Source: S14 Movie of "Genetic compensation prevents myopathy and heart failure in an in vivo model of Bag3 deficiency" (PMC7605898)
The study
The authors use CRISPR/Cas9 to make a zebrafish line with a 19-nucleotide deletion in exon 2 of bag3, which encodes a co-chaperone linked to human cardiomyopathy and myofibrillar myopathy. They examine heart and skeletal muscle in the embryos, and inject morpholinos (antisense oligonucleotides) to knock down bag3 or other genes in mutants and controls.

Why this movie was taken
It belongs to a test of bag1, another member of the Bag family. The embryo is a homozygous bag3 mutant (bag3-/-) injected at the one-cell stage with a splice-blocking bag1 morpholino (200 µM). The paired movie, S13, shows a wild-type embryo given the same morpholino. This is a single-panel close view of the heart in a living embryo, in transmitted light with no fluorescent marker, so colours do not report any molecule. The related heart measurements were made at 72 hours post fertilization; the age is not stated for this movie. Frame interval and scale are not given, there is no printed clock, and many frames in the file are repeats.

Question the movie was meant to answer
How does the heart contract in a bag3 mutant embryo when bag1 is also knocked down?

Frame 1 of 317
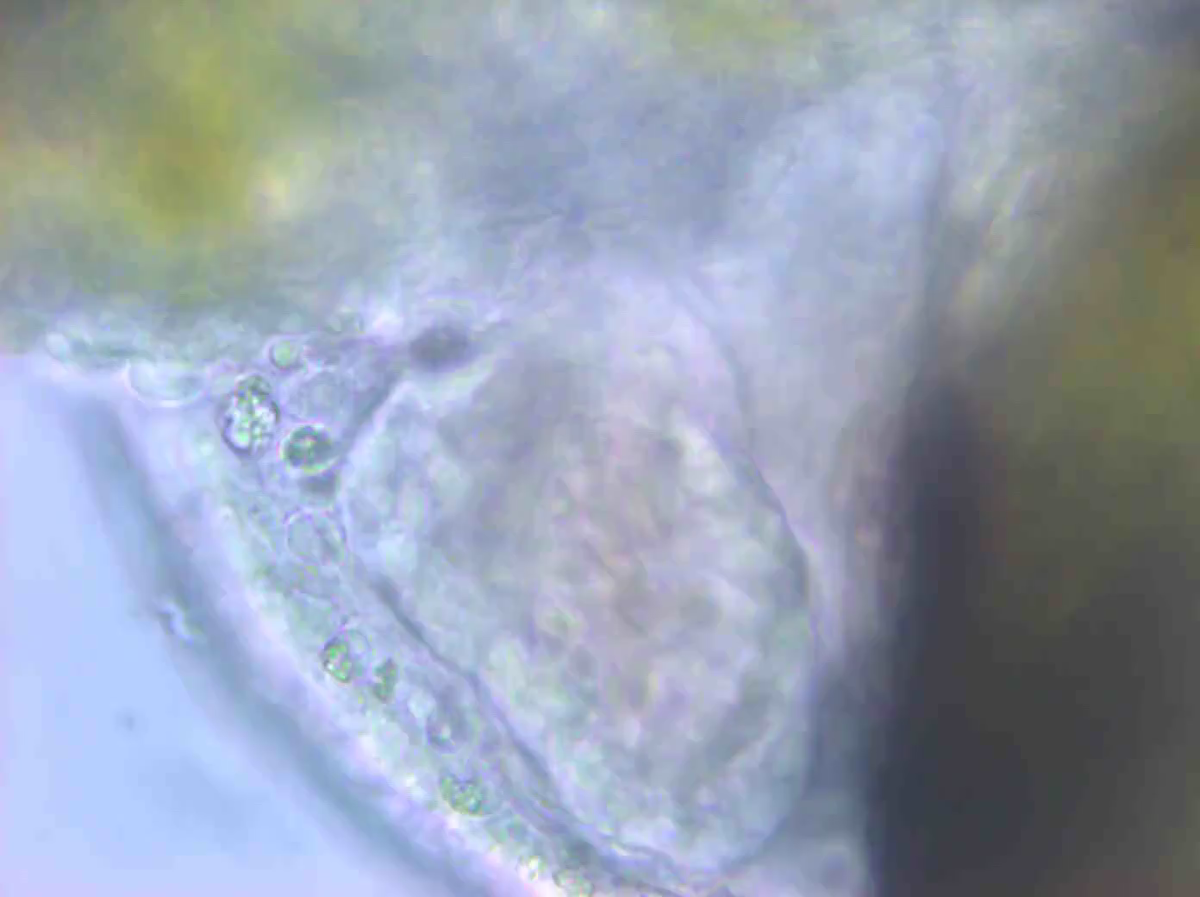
The heart of a living zebrafish embryo is lying in its pericardial cavity, between the head, the dark yolk and the thin ventral body wall, whose rounded, granular cells line one side. At this stage the heart has two main chambers: the atrium receives venous blood and the ventricle drives it into the outflow tract. Each chamber is a thin sleeve of cardiomyocytes around endocardium, and calcium released with every action potential makes the sarcomeres shorten together.

BAG3 is known from other work to be a Z-disc co-chaperone that helps extract and clear filamin damaged by mechanical tension [PMC6078408]. BAG1 shares the Hsp70-binding BAG domain but hands clients to the proteasome, whereas BAG3 routes them to autophagy [PMC7140512]. Knocking down bag1 in a bag3 mutant therefore asks whether the heart still contracts when both are reduced, or whether BAG1 had been covering for the loss.

The large ovoid chamber, probably the ventricle, has a broad pale wall around a faintly pink, mottled centre that suggests blood gathered in the middle of the lumen. A wall this wide beside so compact a blood pool suggests that the myocardium is already partly shortened, though one frame cannot separate mid-contraction from a weakly filling chamber. The wall lies close to the surrounding tissue beside the body wall, so no gross pericardial swelling is evident there.

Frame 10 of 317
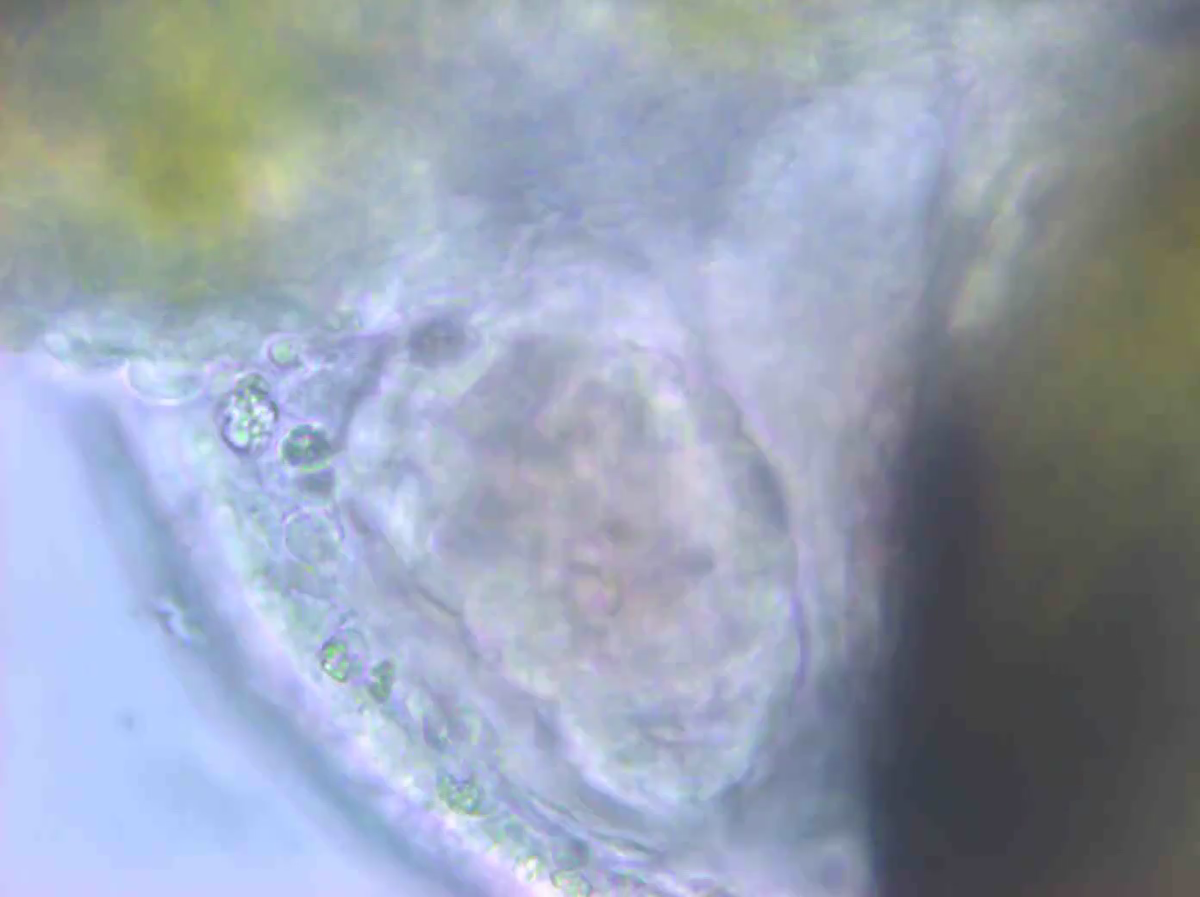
The large chamber, probably the ventricle, has contracted further and looks close to its smallest. Its free end has pulled away from the ventral body wall, and the side facing that wall has moved inward most, while the yolk-facing side has moved only slightly. The granular body-wall cells have stayed in place, so the heart itself is shortening rather than the embryo drifting. This supports reading the broad pale wall of the first frame as myocardium already partly shortened.

An action potential spreading through gap junctions has probably let calcium into the cardiomyocytes, and their sarcomeres are pulling the wall in around the blood. Clear pericardial space now opens between the chamber and the body wall. Pink blood still shows in the centre, so ejection looks partial, although blood lying behind the chamber, for example in the atrium, could show through the pale wall.

So this heart can still produce a coordinated contraction with bag3 mutated and bag1 targeted. The change comes in a single step between repeated images, so its speed cannot be judged.

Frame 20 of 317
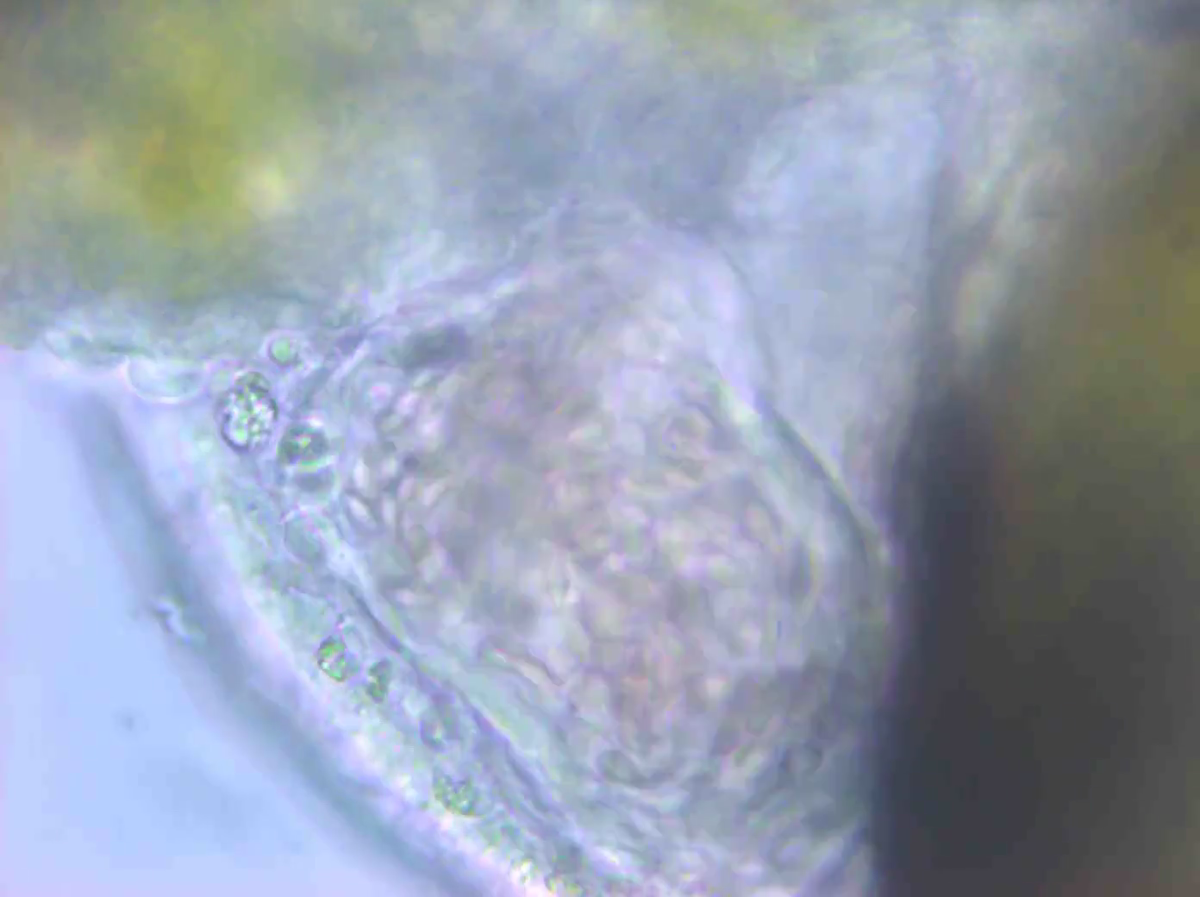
The chamber has relaxed and refilled, completing the return half of a beat. Its outer walls first move out a little, then much further, until the free end again reaches the body wall and the opposite side bulges toward the yolk. The body-wall cells stay in place, so this is filling. Calcium is probably being pumped back into the sarcoplasmic reticulum, releasing the sarcomeres and letting incoming blood stretch the wall.

Densely packed, oval blood cells now fill the lumen, where the contracted heart showed a smaller, blurred pool; some of this clarity may come from sharper image coding. The wall is also thinner than in contraction, as expected when cardiomyocytes lengthen. If this is the ventricle, the atrium supplied the blood, but the thin wall and closeness to the yolk leave the atrium itself possible.

The doubly targeted heart can therefore relax and accept blood as well as shorten. Repeated images still prevent timing the relaxation.

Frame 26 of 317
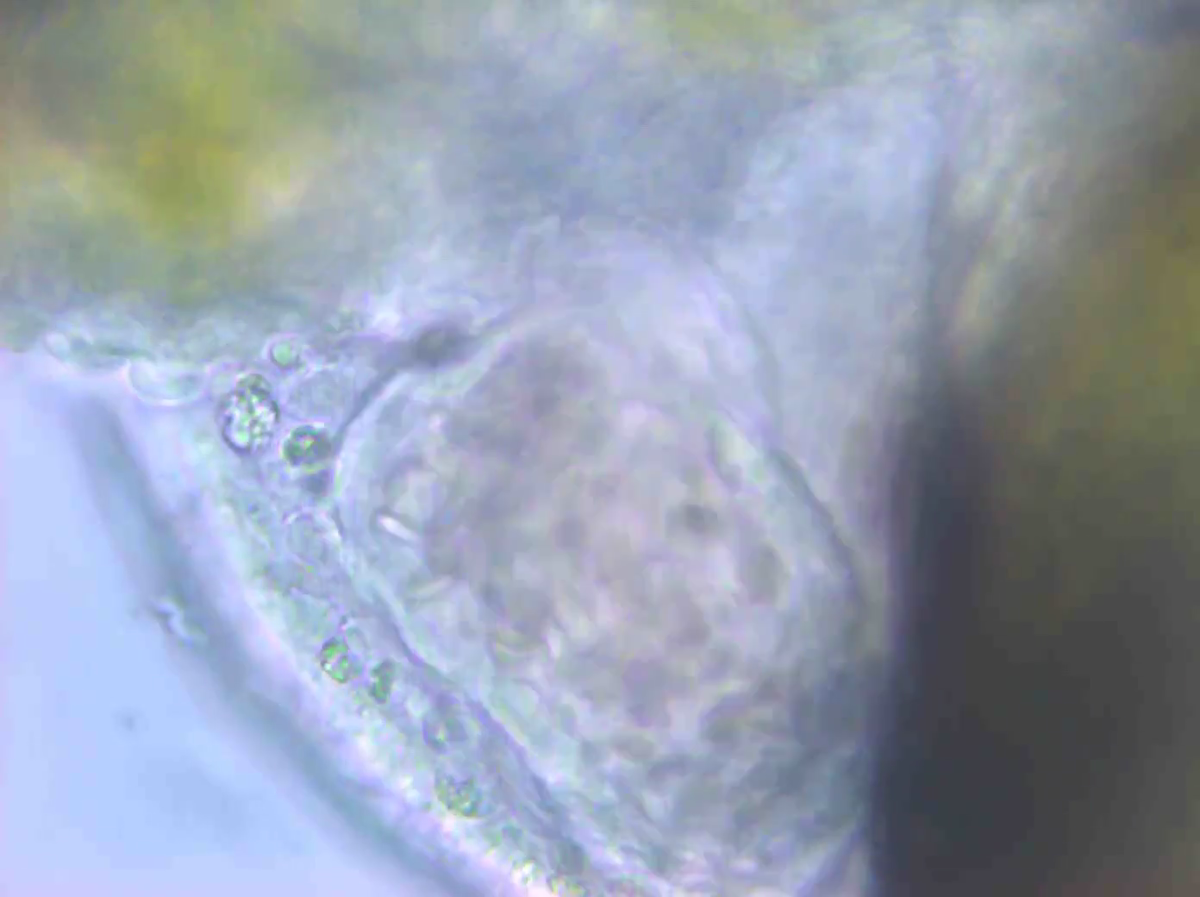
The chamber has started a second contraction, so this heart is beating repeatedly. Its wall has drawn away from the lining tissue near the head, which stays in place, and the side facing the yolk has moved inward slightly. The blood pool has shrunk more clearly than the outer outline, leaving a wider pale band between blood and outer surface. Cardiomyocytes probably thicken as their sarcomeres shorten, pushing the inner surface into the lumen; tilting of the heart through the focal plane could add to this effect.

Many blood cells still fill the lumen, so the chamber is either early in systole or emptying only partly. The crisp ovals have given way to blurred patches and a few streaks, consistent with blood being driven along, although softer image coding could contribute. The thicker wall favours ventricle over atrium without settling it. Contraction can therefore be triggered again after filling, but neither rhythm nor force can be judged yet.

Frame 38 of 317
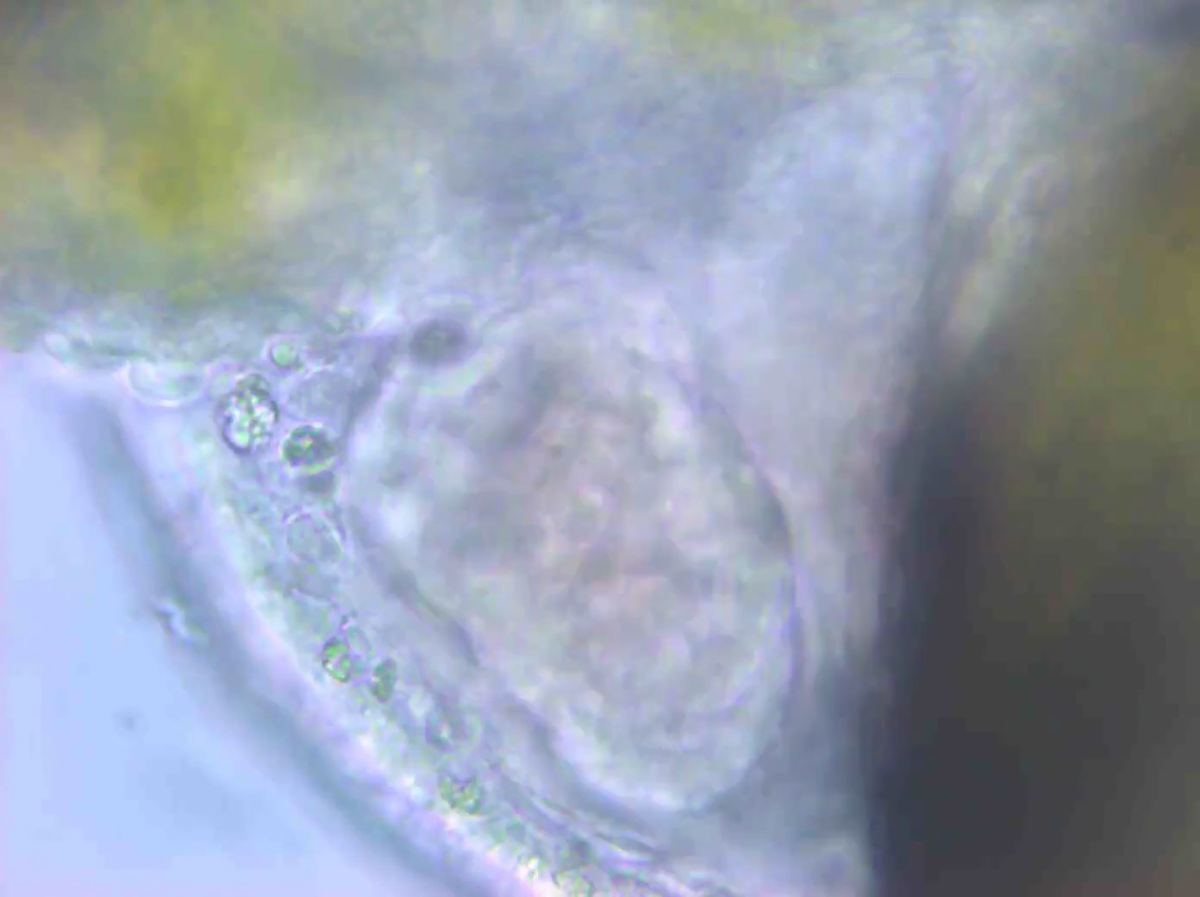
The second contraction has gone much further, so the blood-filled heart of the previous note was caught early in systole. The chamber now shortens along its length as well as narrowing: its free end retreats from the ventral body wall toward the head and rounds up, and the yolk-facing side moves inward, while the body-wall cells stay put. The blood pool shrinks first, and the larger retreat of the outer surface follows. Cardiomyocytes probably thicken inward as they shorten, then draw the whole chamber in as blood leaves, and clear pericardial space opens beside the yolk.

A broad pale wall now surrounds the blood, strengthening the ventricle reading. Pinkish blood still shows in the centre. It may be blood the chamber has not ejected, but it could also be a refilling atrium seen through the contracted ventricle, since the two chambers can overlap in this kind of view. This may also not be peak systole. The doubly targeted myocardium can thus shorten in a coordinated way on successive beats; whether its output is normal needs the paired control.

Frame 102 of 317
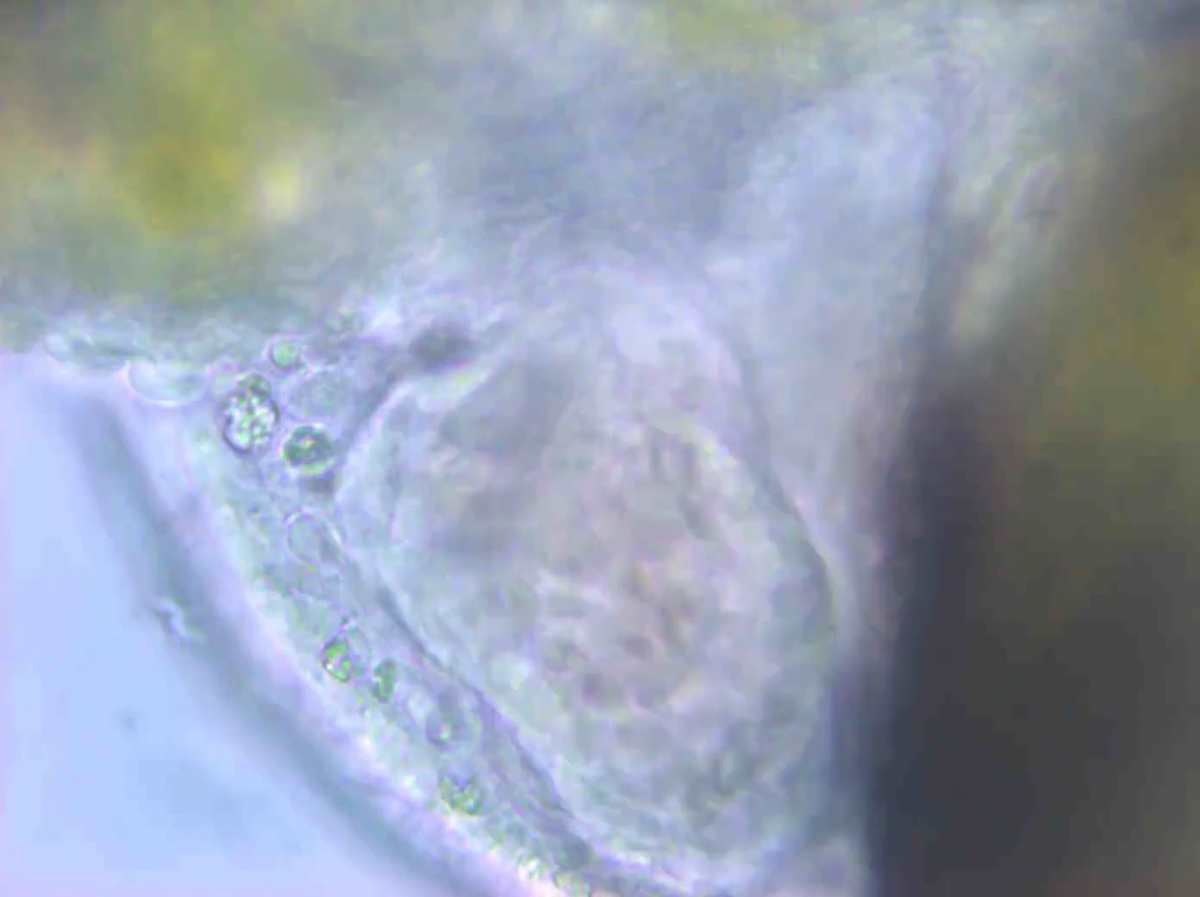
The heart has gone through two complete refills since the contracted state of the previous note, and it is now partway through the next systole. The free end lies near the body wall and the yolk-facing side still bulges outward, yet the blood has already drawn in from the free end and sides, leaving a broad pale wall around a compact pool of streaked blood cells. This repeats the earlier order: the lumen narrows before the outer surface retreats, probably because cardiomyocytes thicken inward. The wall outline almost exactly overlies the one passed two beats earlier, between frames 26 and 38, so excitation drives the muscle along the same path from beat to beat.

In the first refill the chamber broadens partway around a smooth, pink central pool, and cells then reach nearly to the free end. In the second, the half of the chamber nearer the head widens first, while the free end is still withdrawn, and the rest follows. Blood entering from the atrium near that end would explain this, but no valve or atrium is visible.

Filled and contracted shapes recur with no visible dilation or local patch of stalled wall. Excitation and calcium cycling therefore probably remain adequate for coordinated beats, though knockdown efficiency is unknown and normal output cannot be inferred.

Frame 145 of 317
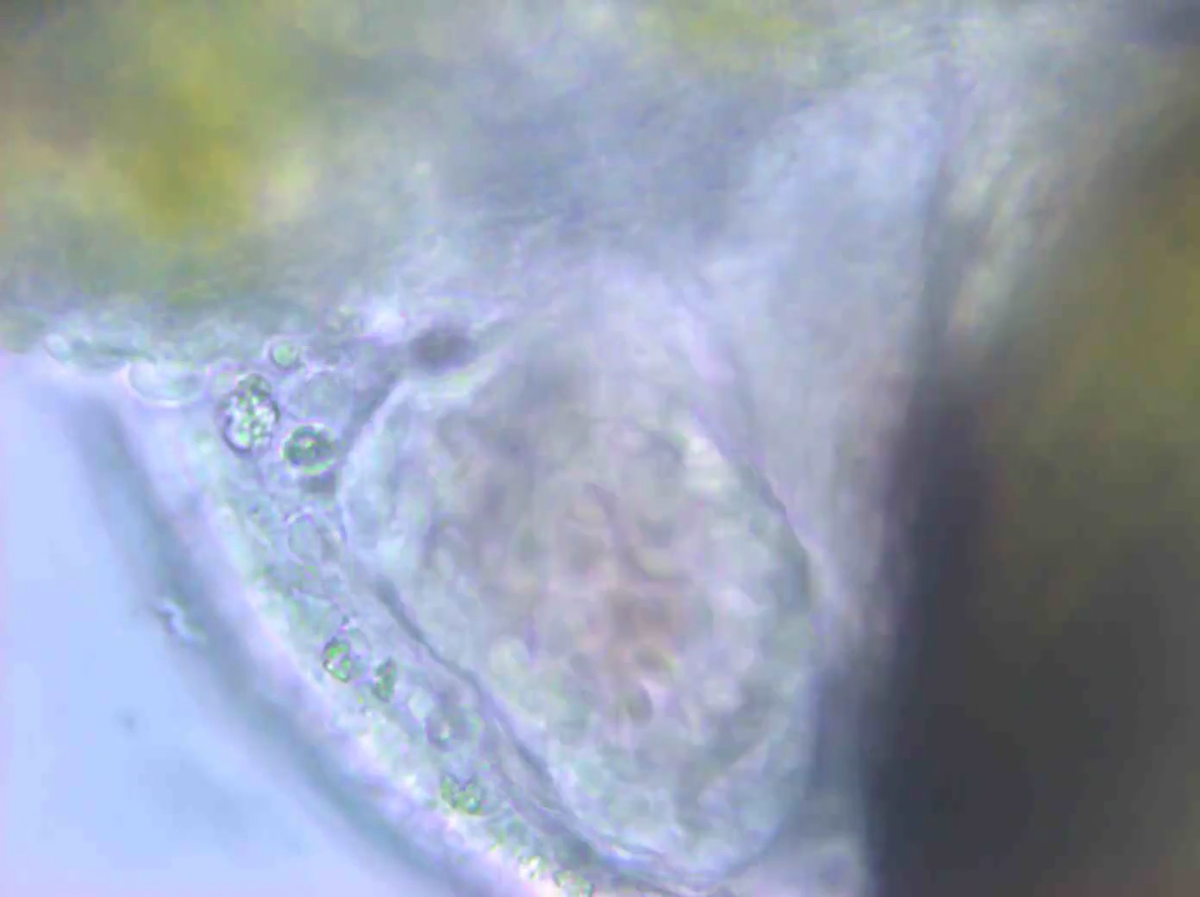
The heart is still beating in the same coordinated way, and the current frame catches the large chamber, probably the ventricle, partway through another systole. Since the previous frame, the myocardium has contracted, with its free end drawn toward the head, then relaxed until oval blood cells again fill almost the whole lumen, and begun shortening once more. The yolk-facing wall has moved inward, and the remaining blood is gathered into a pink central core with curved, streaked cells inside a broad pale wall. Cardiomyocyte thickening probably squeezes the lumen inward here too, perhaps folding its inner lining.

Filled and contracted shapes resemble those seen earlier, and the chamber neither dilates progressively nor leaves a visible segment of wall behind. Over this short recording, then, the bag3 mutant with bag1 targeted sustains contraction and refilling without obvious fatigue. Subtler protein damage at the Z-discs would not show here, and sparse sampling with repeated images leaves rate and rhythm unknown.

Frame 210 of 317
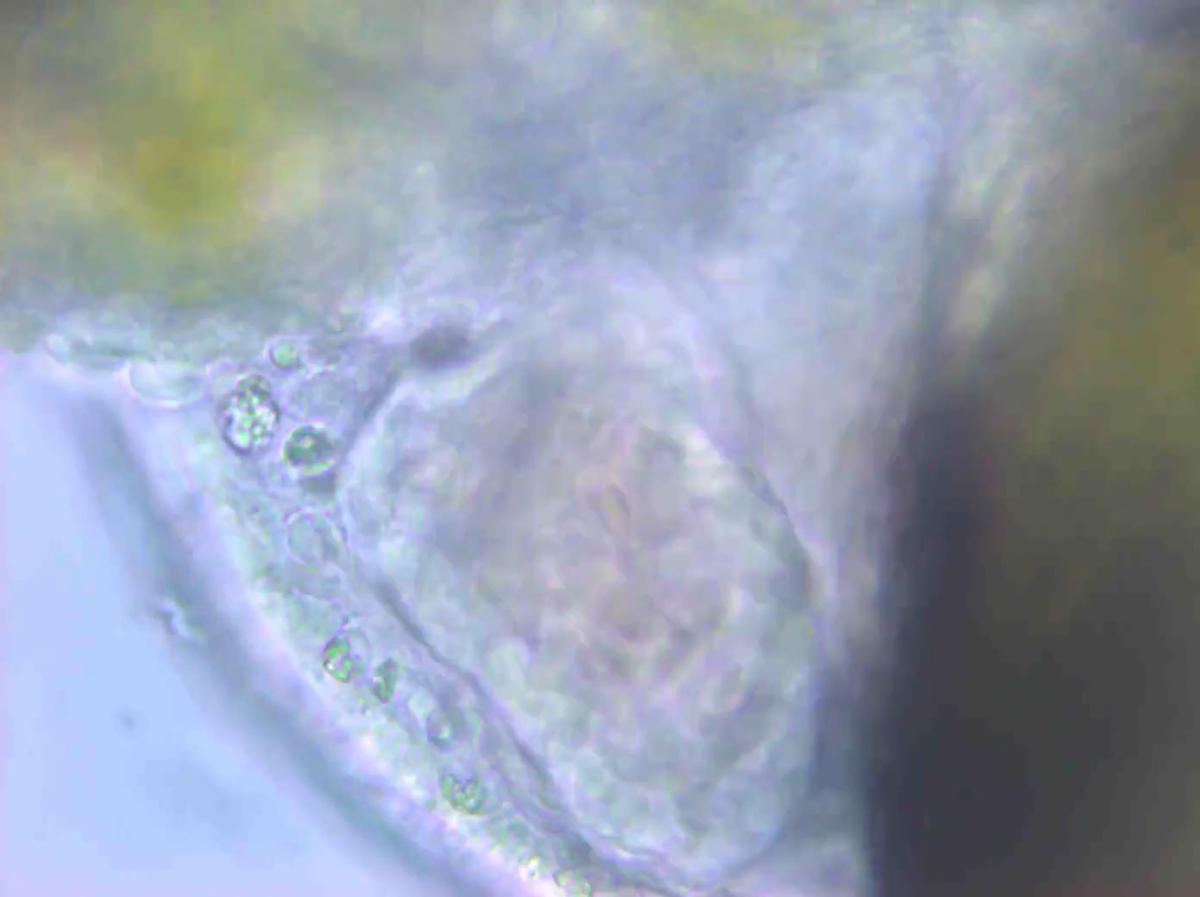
The heart is still beating through full cycles, and the large chamber, probably the ventricle, is again partway through systole, much as at frame 145. The wall follows a similar path, the yolk-facing side bulges and retracts as before, and no part of the visible myocardium stays behind. This argues against progressive dilation or obvious fatigue over the recording.

The latest beat adds detail about refilling. From the contracted state, the chamber first broadens part way while blood forms a smooth, central pink pool with no separate cells visible. Oval cells then spread nearly to the free end and sides, and the wall thins. Rapid inflow from the atrium could blur the cells during that first phase, although soft image coding could too.

The contracted wall looks thick and mottled, probably from shortened cardiomyocytes and perhaps early trabeculae. Whether BAG1 normally compensates for lost BAG3 still needs the paired control and evidence of effective knockdown.

